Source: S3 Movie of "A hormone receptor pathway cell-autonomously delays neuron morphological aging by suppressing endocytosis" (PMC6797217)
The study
The authors study the dendrites of the PVD sensory neuron in C. elegans, comparing normal reproductive development with the dauer diapause, and test the roles of hormone signalling, endosomes and the actin regulator TIAM-1 (a putative Rac GEF).

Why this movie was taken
It is one of three live recordings of dendrite outgrowth (wild type, tiam-1 null mutant, and this one). Here the worm overexpresses TIAM-1(dhph), the C-terminal fragment with the DH and PH domains, in PVD. Animals were immobilised in levamisole and filmed in reproductive development, while secondary (2°) and tertiary (3°) branches form. PVD morphology is shown by membrane-bound myr-GFP; the frames appear as inverted greyscale, so signal is dark. Two animals are in view, but PVD is visible only in the lower one. Maximum projections of confocal stacks, every 3 min for 3 h (61 frames). Ventral down and anterior left are stated for S1 Movie; probably the same here. No scale given.

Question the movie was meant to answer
How do PVD dendrite branches start, extend and retract over time in this strain?

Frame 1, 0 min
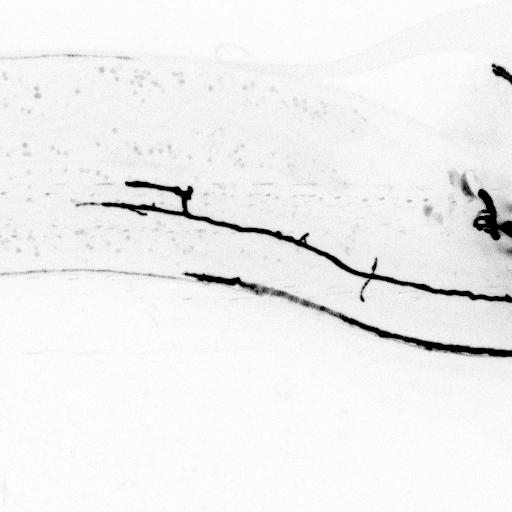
PVD is a mechanosensory and nociceptive neuron that spreads its dendrites between the epidermis and the body-wall muscle. From its primary (1°) dendrite, 2° branches grow dorsally and ventrally, then turn along the body axis as 3° branches, eventually building repeated "menorahs". In other work, epidermal SAX-7 and MNR-1, with muscle-derived LECT-2, guide this growth through the receptor DMA-1, which is linked to actin assembly partly via TIAM-1. Here PVD carries excess TIAM-1 DH-PH fragment, the putative Rac-activating part. Elsewhere a DH-PH construct restored 2° and 3° but not 4° branches in tiam-1 mutants, and TIAM-1 patterned PVD even without measurable Rac1 GEF activity [PMC6370339], so an effect here need not run through Rac.

The arbor is at an early, uneven stage. myr-GFP outlines a continuous 1° dendrite that thins to a fine anterior tip. Near that end, one dorsal 2° branch has already turned anteriorly into a robust 3° branch. Elsewhere the shaft bears only short spurs and a thin dorsal–ventral pair with swollen ends, probably young, actin-rich filopodia that have not yet stabilised. The strong ventral process is probably the PVD axon in the nerve cord. The coiled, bright processes dorsal to the posterior shaft are not PVD branches: they lie inside the second animal, beyond the front of its gut. They are probably its OLL head neurons and their nerve-ring loop, since a ser-2 promoter drives expression in both OLL and PVD [PMC8099987]. One frame cannot say which branches are growing or retracting.

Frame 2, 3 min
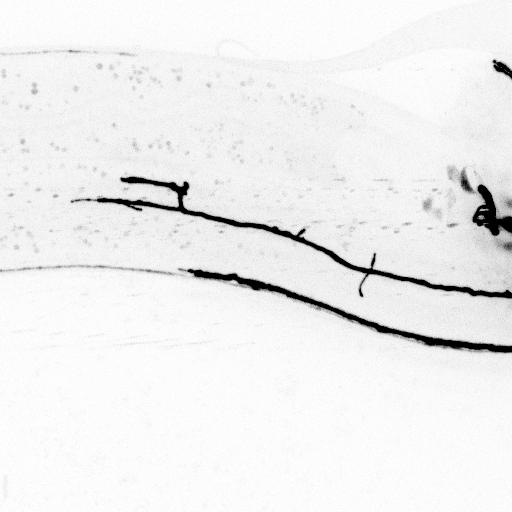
PVD's arbor neither gains nor loses a branch in these three minutes, so excess TIAM-1 DH-PH activity is not driving continuous outgrowth everywhere along the dendrite. Once the worm's slight drift is allowed for, the 1° tip, the anterior 3° branch and the dorsal–ventral pair of filopodium-like branches have all kept their lengths. The young pair therefore persists without extending, perhaps pausing while actin assembly and disassembly balance, or while it lacks a stabilising contact; actin and contacts are not labelled here.

The clearest possible remodelling is in the short dorsal spur midway along the shaft. Its small forked base now looks like a single stub, as if one fine protrusion had been withdrawn or merged, although a shift in viewing angle could produce this. The thin pair also looks less beaded, perhaps because membrane has redistributed within it. The presumed axon's formerly faint stretch is now strongly marked, most likely because it has entered the imaged depth rather than grown.

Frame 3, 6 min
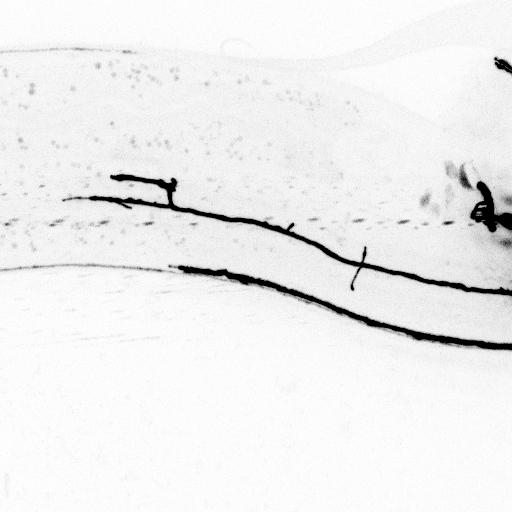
PVD's arbor remains in a pause: relative to the drifting shaft, no branch has started, been lost or clearly changed length. The anterior 3° branch keeps the same reach from its 2° stem, and the 1° tip and the dorsal–ventral pair of thin branches also hold their extent. Six minutes without net growth suggests that excess TIAM-1 DH-PH activity is not enough to make existing tips advance continuously. Tip growth probably still depends on where and when that activity, through Rac or otherwise, is coupled to actin assembly and to guidance contacts.

The only hint of activity is in the ventral member of the thin pair, which looks straighter and ends in a rounder tip. Its membrane or actin may be rearranging without net extension, although a small tilt of the worm could look the same. The mid-shaft spur persists as a single stub, so any side protrusion at its base has not regrown.

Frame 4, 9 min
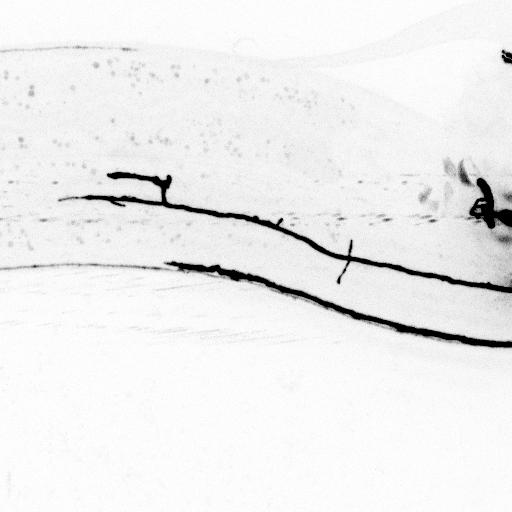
PVD's arbor is still paused: no branch starts, disappears or clearly changes length between 6 and 9 min. The anterior 3° branch, the mid-shaft stub and both thin dorsal and ventral branches persist. At nine minutes, the thin pair outlasts what would be expected of very brief filopodia, so some support, perhaps residual actin or adhesion to the epidermis, probably holds it without driving it forward. The ventral member still ends in a swollen tip but looks slightly uneven again, so its straighter form at 6 min was probably not the start of growth.

What moves is the worm. The shaft around the thin pair slides anteriorly more than the region of the 2° stem does, consistent with slight bending or residual muscle contraction despite levamisole. The coil dorsal to the posterior shaft stays almost in place while PVD slides past it, as expected for head neurons of the neighbouring animal. The apparent simplification of its strands is most likely due to motion during the stack and says nothing about PVD branches.

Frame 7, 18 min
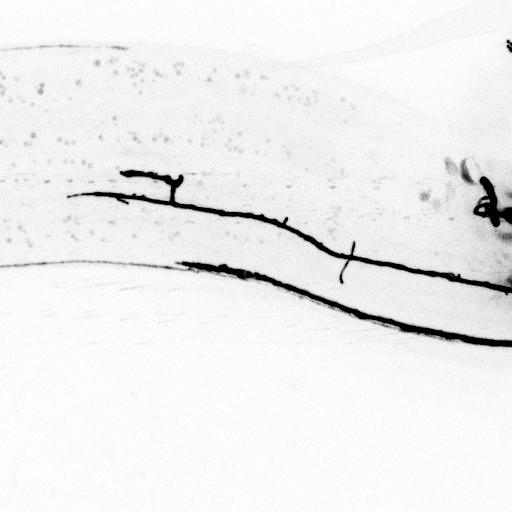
PVD begins small, local remodelling while its overall reach barely changes. A tiny dorsal spur emerges by 12 min from the posterior shaft, well behind the thin pair; by 15 min it has become a cluster of two or three, and by 18 min these are lower and one is hooked. This is probably a new branch attempt, in which local actin assembly pushes out membrane at several neighbouring tips. It lies away from existing branches, as expected if excess TIAM-1 DH-PH lets scattered sites initiate, though one site without a control cannot show that.

Older processes draw back slightly. The dorsal member of the thin pair ends about 15% shorter than at the start, and an oblique ventral spur near the anterior tip has also shortened, both suggesting slow retraction. The 3° branch measures about a tenth shorter; part of this is foreshortening, because the nearby 1° dendrite also shortens by roughly 4%. At the top of the 2° stem, the short prong opposite the 3° branch leans progressively posteriorly, opening the junction into a Y. It could become the posterior 3° arm of a menorah, but slight tilting could also contribute. The ventral thin branch bends near its end without lengthening, and the mid-shaft stub persists.

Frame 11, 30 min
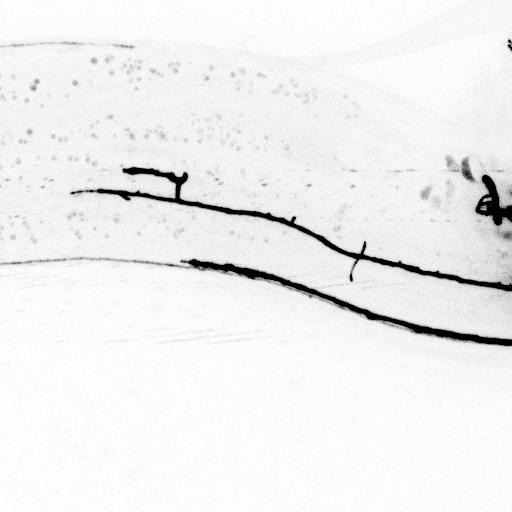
PVD continues to test branch sites that do not progress. The posterior dorsal cluster from the last interval is gone by 21 min, so it lasted less than ten minutes. A low dorsal spur just behind the thin pair shows only at 24 min, and another slightly farther back stands out at 27 min and is a bump by 30 min, when a further bump appears behind it. Probably brief actin assembly pushes membrane out at one site, then collapses without adhesion or a guidance contact to secure it. These structures are near the resolution limit, so rotation of the worm could hide or reveal some of them.

The established arbor largely holds: the anterior 3° branch, its short posterior prong and the thin pair stay close to their 18-min lengths. The prong's posterior lean has stopped without elongation, weakening my suggestion that it was starting the second menorah arm. The mid-shaft stub looks marginally shorter, and the oblique ventral spur near the anterior tip keeps shortening. The shaft around the thin pair slides posteriorly more than the 1° tip, so body movement explains that added spacing. Excess DH-PH still gives no sustained outgrowth here.

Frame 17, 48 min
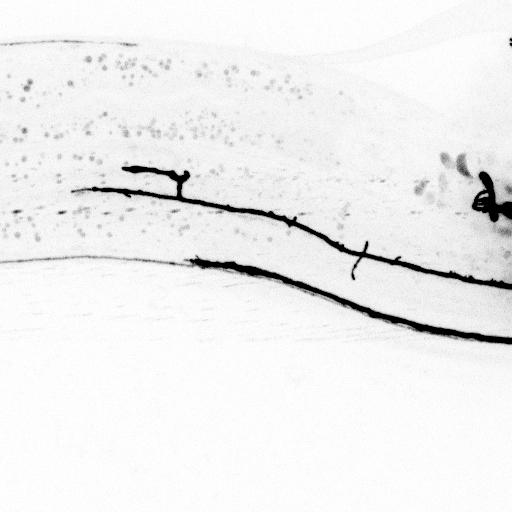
PVD now starts branches more often, mainly on the 1° shaft posterior to the thin pair, but none elongates into a 2° branch. Small dorsal spurs appear there from 33 min, and one persists near the same site through 48 min, though it shortens. From 39 min, further spurs rise nearer the posterior edge, giving a finely serrated shaft. Close behind the thin pair, a hooked spur appears at 42 min, shrinks by 45 min and is gone by 48 min, when another projects slightly farther back. Initiation is not only posterior: a small ventral spur sits just anterior to the pair at 33–39 min, and near the anterior end a slender dorsal spur rises by 33 min, peaks at 36 min and is gone by 45 min.

Such turnover fits brief bursts of actin assembly at scattered sites, perhaps favoured by excess DH-PH activity, with few securing a stabilising contact. Both are inferences, since neither Rac activity nor actin is labelled. The anterior 3° branch, its prong and the ventral thin branch hold their lengths, while the dorsal thin branch is now about a quarter shorter than at the start. The mid-shaft stub persists with a slight ventral bump. Initiation has risen without net arbor growth.

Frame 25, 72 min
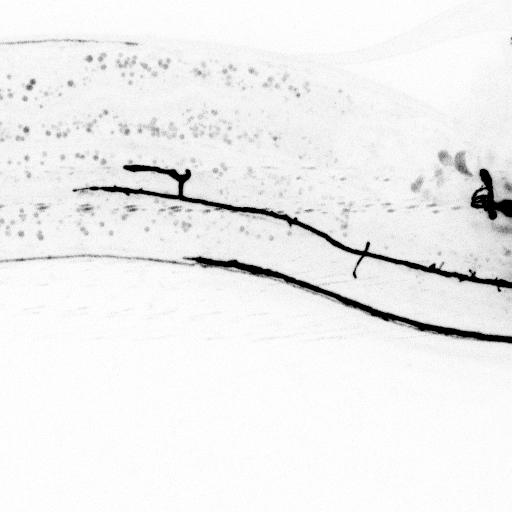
PVD concentrates its branch attempts in the posterior stretch of the 1° dendrite, where they become taller and more elaborate but still do not mature into 2° branches. The spur just behind the thin pair is gone by 51 min, and that part of the shaft is smoother. Farther back, a thin dorsal spur stands out by 51 min and persists to 60 min, then collapses to a bump by 63 min. In the same three minutes, thicker, curled protrusions rise at low bumps just anterior to it, a separate site, and become a small fork by 66–69 min. By 72 min a ventral spur is clear near the posterior edge, and another dorsal cluster rises closer to the pair. Mid-shaft, a thin ventral spur grows beside the old stub at 57–60 min and is a low bump by 63 min, so attempts are not confined to the posterior.

Initiation on both sides fits repeated local actin assembly, probably promoted by excess DH-PH activity, with forking where a protrusion seeds a second tip. The posterior clustering suggests that local membrane supply or adhesion also matters. The anterior 3° branch, its prong and the ventral thin branch hold, but the dorsal thin branch keeps shortening, to about two-thirds of its starting length, so slow retraction runs beside the rapid turnover.

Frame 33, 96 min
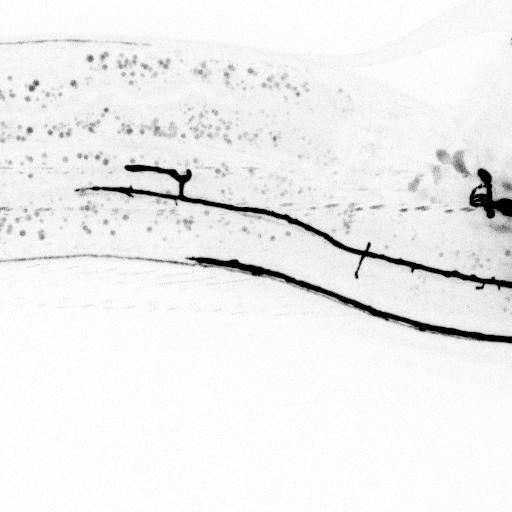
PVD's posterior 1° dendrite shifts from dorsal to ventral branch attempts, and one of these lasts unusually long. Dorsal spurs are most widespread at 78 min, thin out by 84 min and are low bumps by 87 min. A new ventral spur near the posterior edge appears by 75 min, already bent anteriorly at its end, and keeps its site through 96 min; its foot along the body axis is longest at about 93 min. This resembles a miniature 2°-to-3° turn, perhaps guided by epidermal cues, but the spur remains very short. Its survival suggests that adhesion or continued actin support has secured it while its neighbours collapsed. A second short ventral spur just behind it also persists.

Closer to the thin pair, a protrusion crossing the shaft at 81–84 min loses its dorsal part, leaving a small ventral spur by 87 min. A dorsal spur rises between the old stub and the pair at 90 min and is flattened by 96 min. New tiny spurs appear at 93 min near the anterior tip and ventrally at the base of the 2° stem, so initiation recurs along the whole shaft. The mid-shaft stub and its ventral bump have flattened into the shaft. The 3° branch and thin pair change little in this interval.

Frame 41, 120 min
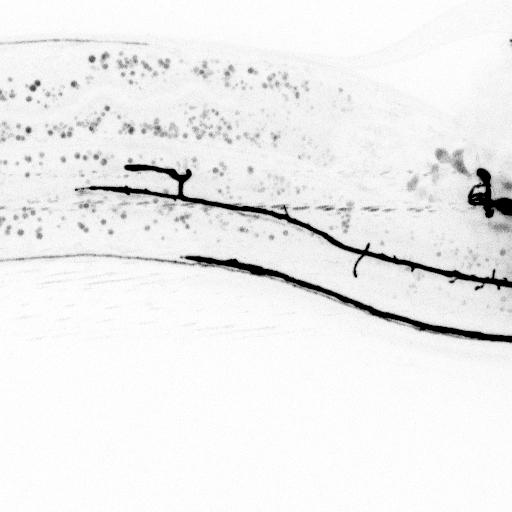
PVD renews branch initiation along much of its 1° shaft, but new spurs still turn over faster than they mature. Posteriorly, a dorsal cluster present at 99 min has shrunk by 105 min. A small dorsal spur behind the thin pair is visible from 105 min and gone by 117 min, when another projects closer to the pair. By 114 min a taller dorsal spur stands near the footed ventral spur, and by 117 min a second ventral spur with a bent end appears anterior to it. Near the anterior tip a dorsal spur shows only at 114–117 min. Mid-shaft, a dorsal spur stands at the site of the flattened stub at 111 min and is gone by 114 min; at 120 min a thin spike emerges slightly anterior to that site, suggesting that a short stretch of shaft can be used repeatedly.

The footed spur has survived about 45 min without clearly extending along the body axis, so stabilisation alone does not produce a 3° branch; directed actin assembly or guidance signalling may be limiting. The thin ventral branch curves without lengthening, while the 3° branch holds. The tiny ventral spur at the base of the 2° stem lasted until about 108 min and is gone by 114 min.

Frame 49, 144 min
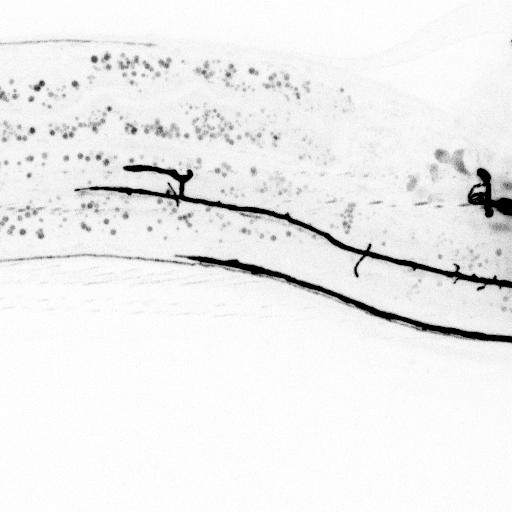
PVD starts its most lasting anterior branch attempt beside its oldest branch. By 132 min a thin dorsal spur has risen from the 1° shaft just anterior to the 2° stem, slanting anteriorly beneath the 3° branch, opposite the place where a ventral spur stood at 93–108 min. By 138 min it carries side protrusions while a ventral spur emerges again near its base, and it is simpler by 144 min, with the ventral spur still there. Local actin assembly probably pushed out several tips, some of which then collapsed. Repeated attempts beside an established menorah show that a mature neighbour does not prevent initiation, perhaps because excess DH-PH weakens that restraint, though no control is shown here.

Elsewhere turnover continues. A small dorsal spur between the stem and the old stub shows at 138–141 min and has nearly gone by 144 min. The mid-shaft spike shrinks to a bump and the tall posterior dorsal spur shortens, while a curled dorsal spur stands opposite the more anterior ventral spur by 144 min. The footed ventral spur has now lasted about 70 min without clear elongation. The 3° branch and the ventral thin branch hold their lengths; the dorsal thin branch is now little over half its original length. Initiation still outpaces maturation.

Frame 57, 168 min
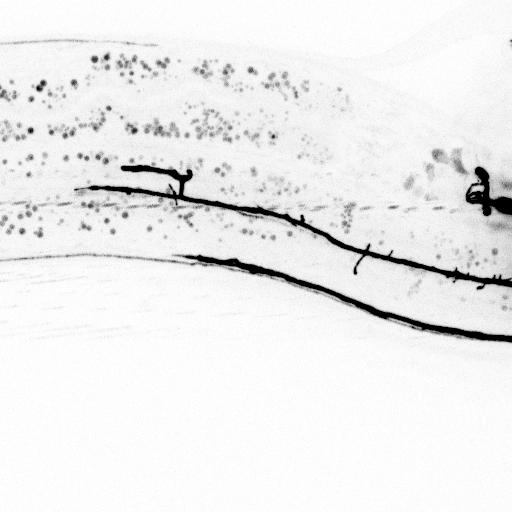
PVD keeps starting branches along the shaft, each short-lived. By 150 min a tall dorsal spur with a thickened tip stands just posterior to the 2° stem; it shortens through 153–159 min and is nearly gone by 162 min. By 159 min a thin dorsal spur rises farther back, still anterior to the old mid-shaft bump; it is short and blunt by 162 min and a bump by 165 min. By 168 min two more appear: a short, thick one just posterior to the old bump and a thin one a little behind the thin pair. Each formed within about three minutes, a speed that fits a burst of local actin assembly pushing out membrane already at hand, and the first two were withdrawn within about six to twelve minutes.

Posteriorly, the curled dorsal spur straightens and shortens from 147 min, then persists, while the small ventral spur nearer the pair disappears by 150 min. The footed ventral spur has lasted over 90 min without elongating, and the spur anterior to the 2° stem has survived since 132 min. Survival and growth thus remain uncoupled; excess DH-PH may favour initiation without directing extension. The 3° branch measures about 5% longer, near the limit of what can be resolved, and the thin pair changes little.

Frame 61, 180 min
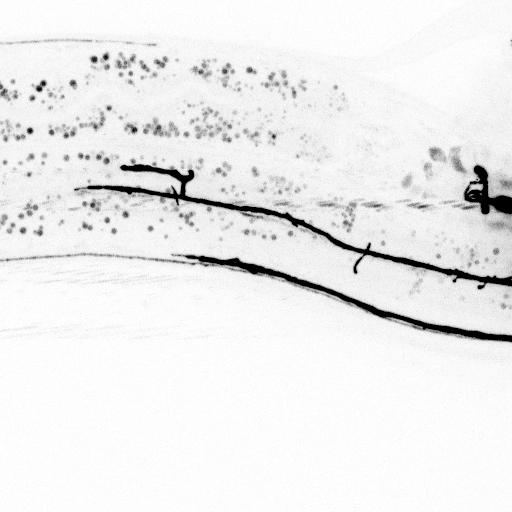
PVD withdraws most of its newest dorsal spurs, ending the recording with little net arbor growth. The mid-shaft spur and the one behind the thin pair, both new at 168 min, are already shorter at 171 min. By 177 min the first is a low bump and the second is gone. Posteriorly, a burst runs against this: dorsal spurs multiply into a comb by 174 min, then shrink to a bump or two by 180 min. Formation and collapse within minutes fit actin assembly that soon gives way to disassembly, probably because no adhesion or guidance contact secures the tips.

The two ventral posterior spurs outlast this collapse, the footed one now over 100 min old, and the spur anterior to the 2° stem also persists. Selective survival argues for local stabilisation, perhaps by epidermal contacts. The 3° branch and thin pair hold. Excess DH-PH is thus compatible with frequent initiation but not sufficient for sustained extension here; whether it raises initiation needs the control movies.

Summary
PVD builds its arbor by pushing out membrane, probably with local actin assembly, and keeping the few protrusions that become stabilised. In other work, DMA-1 can drive outgrowth without its ligands, while ligand binding stabilises the branches that reach them [PMC12680191]. Here, with excess DH-PH fragment, PVD makes many attempts and keeps few. From 0 to 9 min the arbor is almost static. Small spurs appear from 12 min, and by 39–48 min the posterior 1° shaft is finely serrated. Taller, forked dorsal clusters form at 51–78 min, then collapse by 87 min. A ventral spur appears by 75 min with a bent foot and lasts to the end. Attempts also recur near the anterior end (33–42 min), mid-shaft (57–60, 111, 120, 159, 168 min) and on either side of the 2° stem (93, 132, 150 min). A last dorsal comb (174 min) collapses by 180 min. The 1° tip keeps its reach. The anterior 3° branch shortens by about a tenth by 18 min, partly through foreshortening, recovers by about 60 min and ends about 5% longer than at the start. The thin dorsal branch shortens steadily to just over half its length.

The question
Branches start as fine spurs directly on the 1° dendrite, on both sides and mostly posteriorly, often within one 3-min interval. They extend briefly, some fork or bend, and most shrink within minutes to tens of minutes (12–21, 51–63, 150–162, 168–180 min). A few persist: two posterior ventral spurs and the spur beside the 2° stem (compare 120, 144 and 180 min). Retraction can also be slow, as in the thin dorsal branch (0, 48, 120 min). No new spur becomes a full 2° or 3° branch. In the wild-type movie, by contrast, one ventral 2° branch about doubles in length within 30 min and turns along the body axis, and many long, thin branches are present by 3 h. In the tiam-1 null movie, spurs also form but few extend. In this animal new branches therefore start readily but rarely lengthen. With one or two animals per strain, and probably small age differences, the effect of DH-PH on initiation rate remains open.

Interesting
1. Posterior ventral spurs outlast dorsal ones. Four ventral spurs last about an hour or more (from about 72, 75, 87 and 117 min), whereas posterior dorsal ones last from minutes to about 50 min. The ventral epidermis may offer better adhesion or guidance cues. Confidence is moderate for the pattern and low for the cause, from one animal. Spur lifetimes could be scored by side in many worms with SAX-7 labelled, then with SAX-7 or DMA-1 removed.

2. The thin dorsal branch shortens by about 40% over the first two hours while its ventral partner shortens by only about 5% and new spurs form nearby. Retraction may therefore be controlled branch by branch rather than by one neuron-wide signal. The spacing between the 1° dendrite and the axon changes by only about 3%, so tilt alone is an unlikely explanation; the cause is unknown. Imaging an actin reporter and a Rac sensor in PVD would test this.

3. Granules in two rows along the body of both animals brighten from 0 to 180 min, to more than twice their starting contrast. They are probably autofluorescent gut granules rather than PVD. They also brighten in the wild-type and tiam-1 null movies, where they level off after about 90 min, so the change is not specific to DH-PH. Blue light can sharply raise gut-granule fluorescence within seconds [PMC12610399], so a slower response to repeated exposure is plausible, as is a change with levamisole. Unilluminated and GFP-free controls would distinguish these.

